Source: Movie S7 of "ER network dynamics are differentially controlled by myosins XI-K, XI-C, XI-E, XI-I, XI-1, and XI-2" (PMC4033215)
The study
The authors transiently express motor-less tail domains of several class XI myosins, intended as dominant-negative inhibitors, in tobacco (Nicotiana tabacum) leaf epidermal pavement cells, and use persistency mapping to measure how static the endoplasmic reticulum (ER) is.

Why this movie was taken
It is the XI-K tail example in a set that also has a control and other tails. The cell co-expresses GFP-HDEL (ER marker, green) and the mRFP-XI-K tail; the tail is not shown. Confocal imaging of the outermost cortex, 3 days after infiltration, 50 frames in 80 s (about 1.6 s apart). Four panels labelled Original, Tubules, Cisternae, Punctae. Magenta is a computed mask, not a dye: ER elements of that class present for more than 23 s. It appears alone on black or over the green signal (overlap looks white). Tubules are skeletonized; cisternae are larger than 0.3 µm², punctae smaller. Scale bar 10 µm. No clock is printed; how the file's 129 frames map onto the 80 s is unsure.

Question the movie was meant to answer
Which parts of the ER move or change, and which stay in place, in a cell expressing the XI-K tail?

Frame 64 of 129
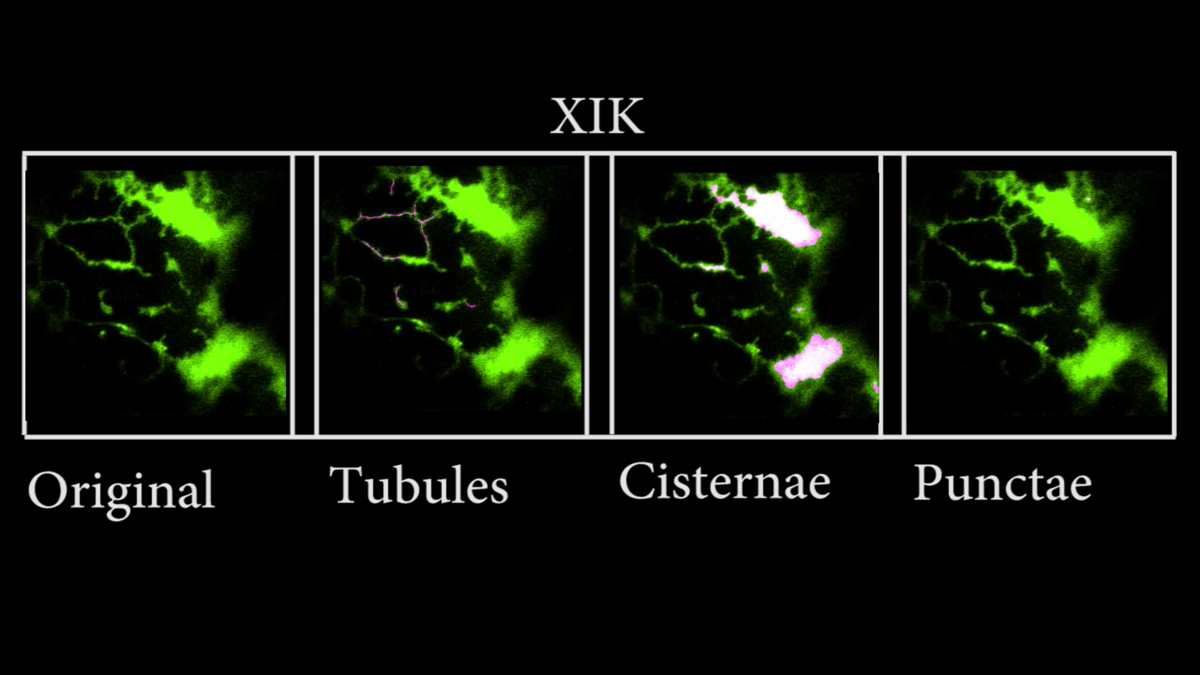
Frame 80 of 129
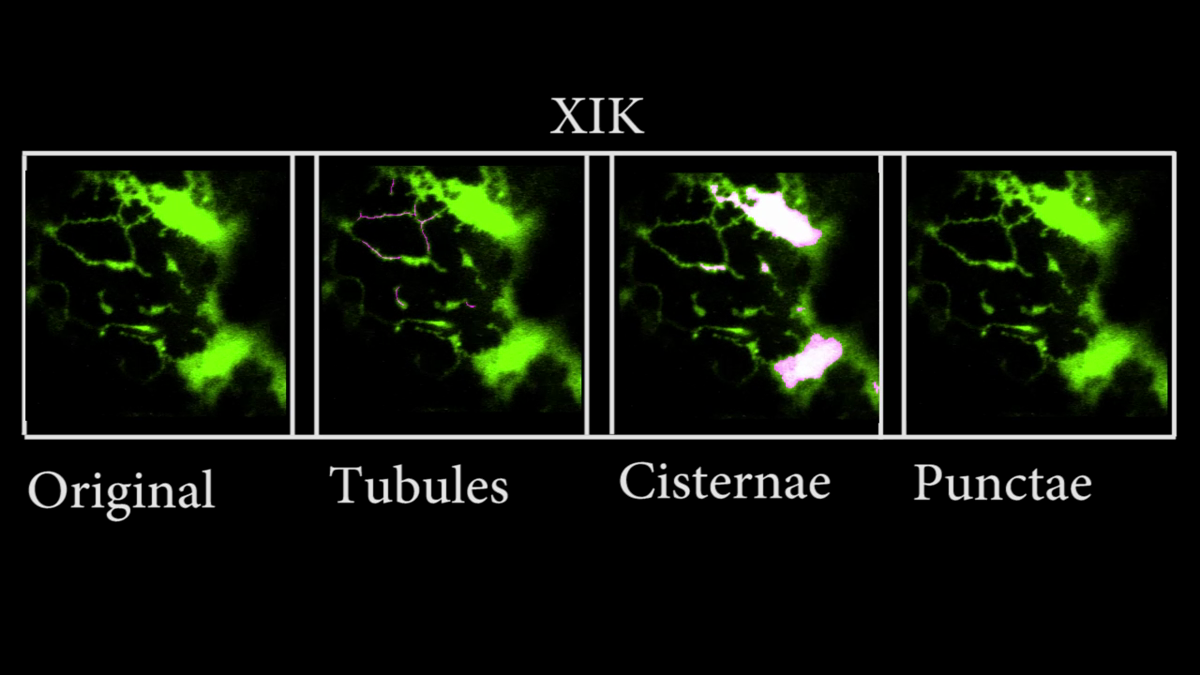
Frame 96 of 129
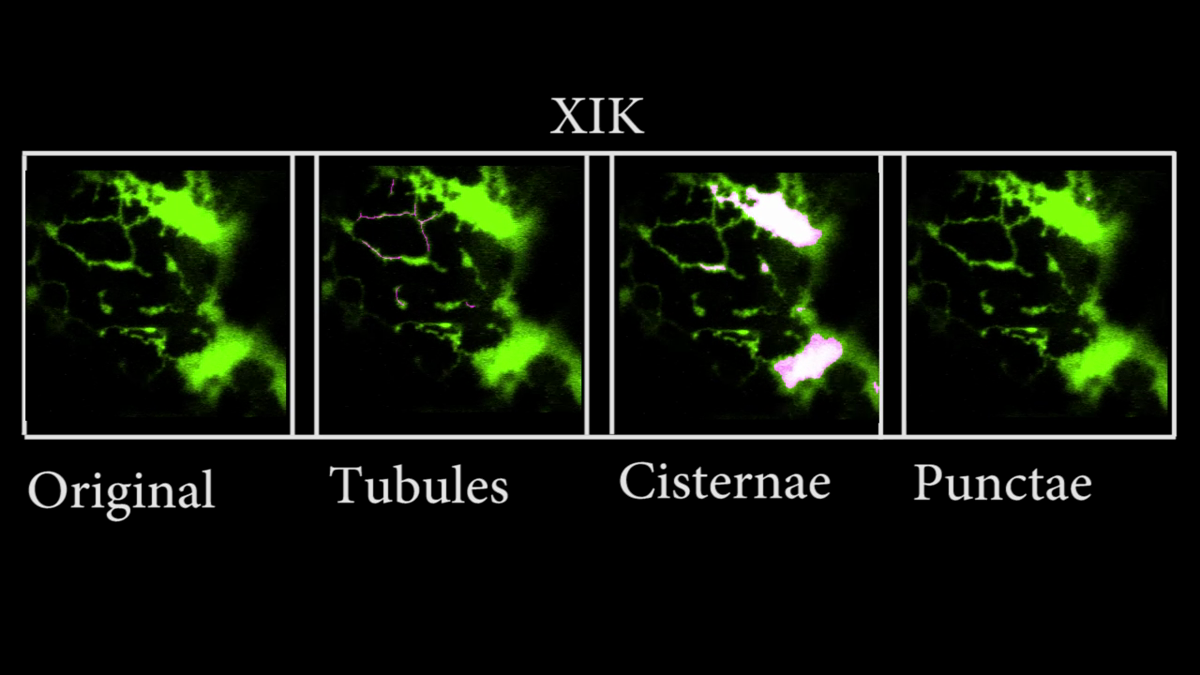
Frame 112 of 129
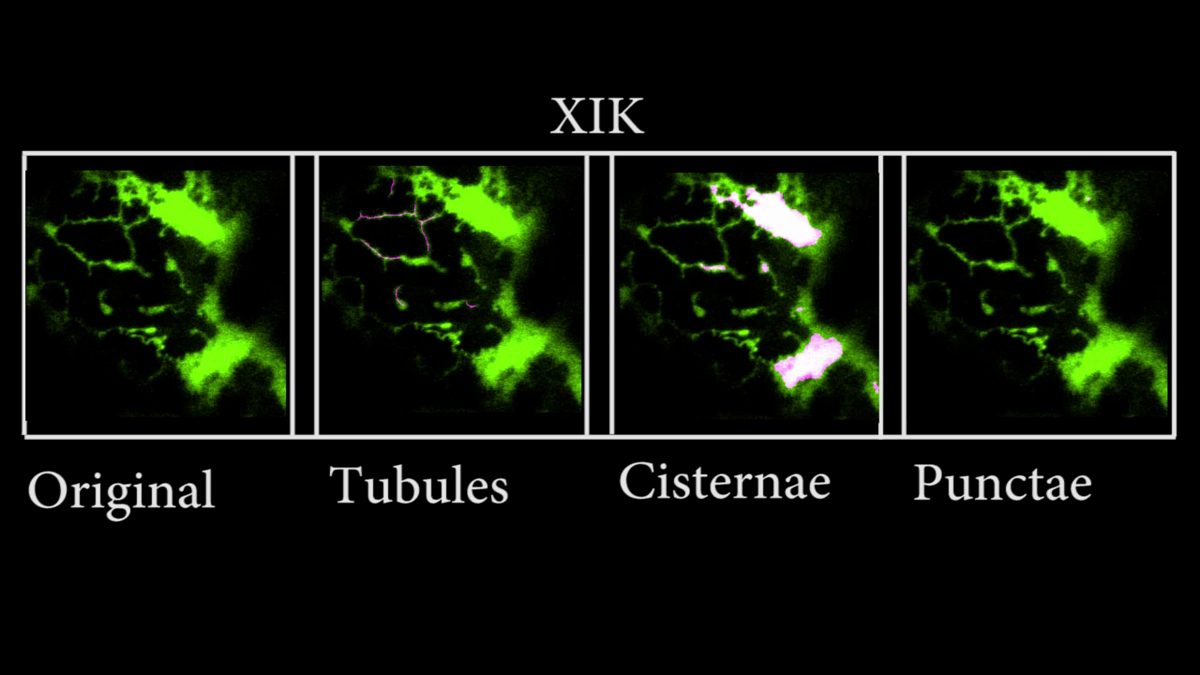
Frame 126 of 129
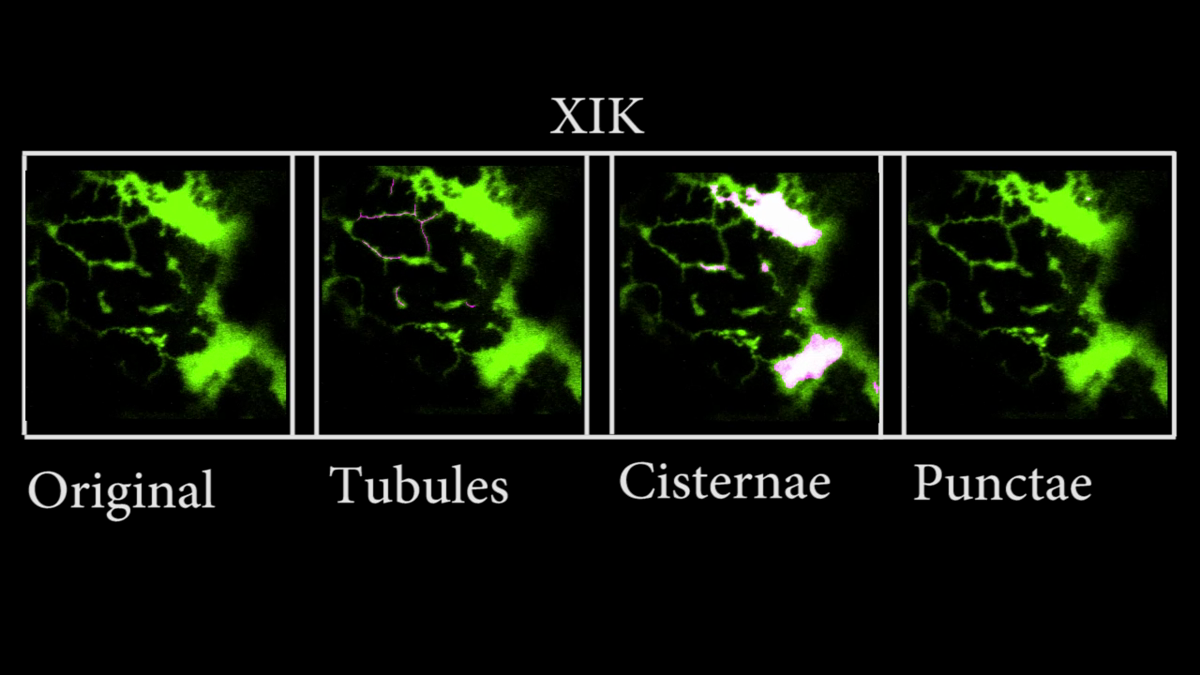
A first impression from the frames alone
Two ER threads lie side by side for tens of seconds without clearly merging into one. Seen: the new tubule slides over and beside the old strand, the two separate into near-parallel threads (77-88), enclose a narrow loop, and then become a wavy, beaded tangle (106-128) that remains distinguishable as two threads. Known: ER tubules commonly fuse into three-way junctions through RHD3-family GTPases, and small polygons tend to close. Inference: the threads may be held side by side by adhesion or a shared cytoskeletal track while fusion or loop closure is delayed. The waviness after arrest suggests slack, which would mean that the earlier straightness reflected tension from pulling.

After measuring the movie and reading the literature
Two ER threads seem joined near ends
In one leaf cell with a blocked motor protein, a new ER tubule slid past an old strand and stayed visibly separate from it in the middle for about 45 seconds, while its ends appeared to touch or join the old strand, although real membrane fusion could not be tested.

Whether the two threads fused cannot be tested here: there is no photoactivation, no z-stack and no actin label. One event in one cell was followed, so nothing below is a claim about XI-K tail cells in general.

The first reader saw two ER threads side by side without merging, and suggested delayed fusion or loop closure. The separation is real. After removing repeats the movie is 50 images, 1.6 s apart. A new tubule with a bright head enters at about 16 s and advances at 0.36 µm/s. It overlaps the free end of an old strand at about 24-32 s, then swings clear. In the middle, two ridges are resolved in 10 of 10 sampled images at one position and 9 of 10 at another. The gap narrows slowly, from about 1.6 to 1.3 µm. Threads that far apart are not held together by membrane adhesion in the middle.

The claim that they do not merge is weaker. At about 37-42 s the trailing part of the new tubule bends 0.9 µm onto a static punctum and stays kinked, though the measured bridge to that punctum is weak. From about 42 s a bridge appears at the node end; it exceeds the middle in 11 of 11 images at first but in only 7 of 13 later. At the free end the bridge exceeds the middle in 12 of 12 images from about 61 s, and the two peaks become one. The middle itself is partly bridged at times, notably late. A narrow ring, joined near both ends and slow to close, is the best reading; blur between depths, or contact without fusion, remain possible.

The old strand brightens from 171 to 256-284 units, but three images after the first bridge, and one reference structure brightened by 66% too. This does not show lumen flow. Waviness in the new tubule is mostly the kink; in the old strand it is near noise.

Parallel threads lasting about 25 s occur in 5 of 5 other movies, and XI-K has the fewest, 8 against 26-99. This speaks against an XI-K excess, though the count mixes in ordinary meshes.

The source paper names sliding and polygon formation, shows the double trace only as low-persistence skeleton in Figure 2, and warns about parallel tubules. A review of the same data lists failed 'final ring closure' and more blind-end tubules with XI-K tail, and junctions from static nodes. What is left is one timed example of a known kind.

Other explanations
1. Different depths, bridges are blur (20%). For: optical section about 2-3 µm; free overlap at acq 15-20; fluctuating bridges. Against: lasting kink at the punctum and single peak at the free end. Not excluded.

2. Contact or tethering at the ends without fusion, the first reader's idea (20%). For: Sey1p tethers without fusing in vitro; no lumen test. Against: in the middle the threads are 1.2-1.6 µm apart, too far for membrane adhesion (established knowledge), so it could act only at the ends.

3. Separate parallel actin or organelle tracks as the whole cause (5%). For: straight advance at 0.36 µm/s. Against: nothing direct; actin not imaged.

Loss of tension is an added idea, not a full rival: the contour ratio rises from acq 24, but mostly through the kink.

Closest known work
Nearest: PMC5216105 (opened, keyword passages), a review of the same tobacco data. Its Table 1 lists 'final ring closure' as inhibited by XI-K and XI-1 tails, with rings accumulating at junctions and more blind-end tubules; it also describes junctions forming from static nodes. Same: unclosed ring, blind end, static node. Differs: a summary, no single event. Left as new: only this one timed sequence.

PMC11494354 (opened, passages): tension-driven sliding and loop closure, modulated by tethering, in COS7 cells. Differs: animal cells, no myosin tail.

PMC5562884 (opened, passages): Sey1p liposomes tether without fusing. Differs: in vitro.

PMC3866526 (opened, passages): RHD3 as main plant ER fusogen; cable-like ER without it.

PMC4033215 (source, opened).

PMC5100027 (abstract only): ER-plasma membrane contacts and cortical ER stability.

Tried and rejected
Repeated file frames were removed. Drift is too small to matter. The closed-mesh detector missed the target pair, so its counts are ignored. The rightmost-pixel tip tracker locked onto the old node; the bright-head centroid was used. Signal transfer as proof of lumen continuity was rejected, as a reference also rose 66%. An XI-K excess of parallel threads was rejected: XI-K had 8 sites against 26-99 elsewhere. 'Joined only at the ends' was narrowed, because the middle bridge reached 48-72 at times.

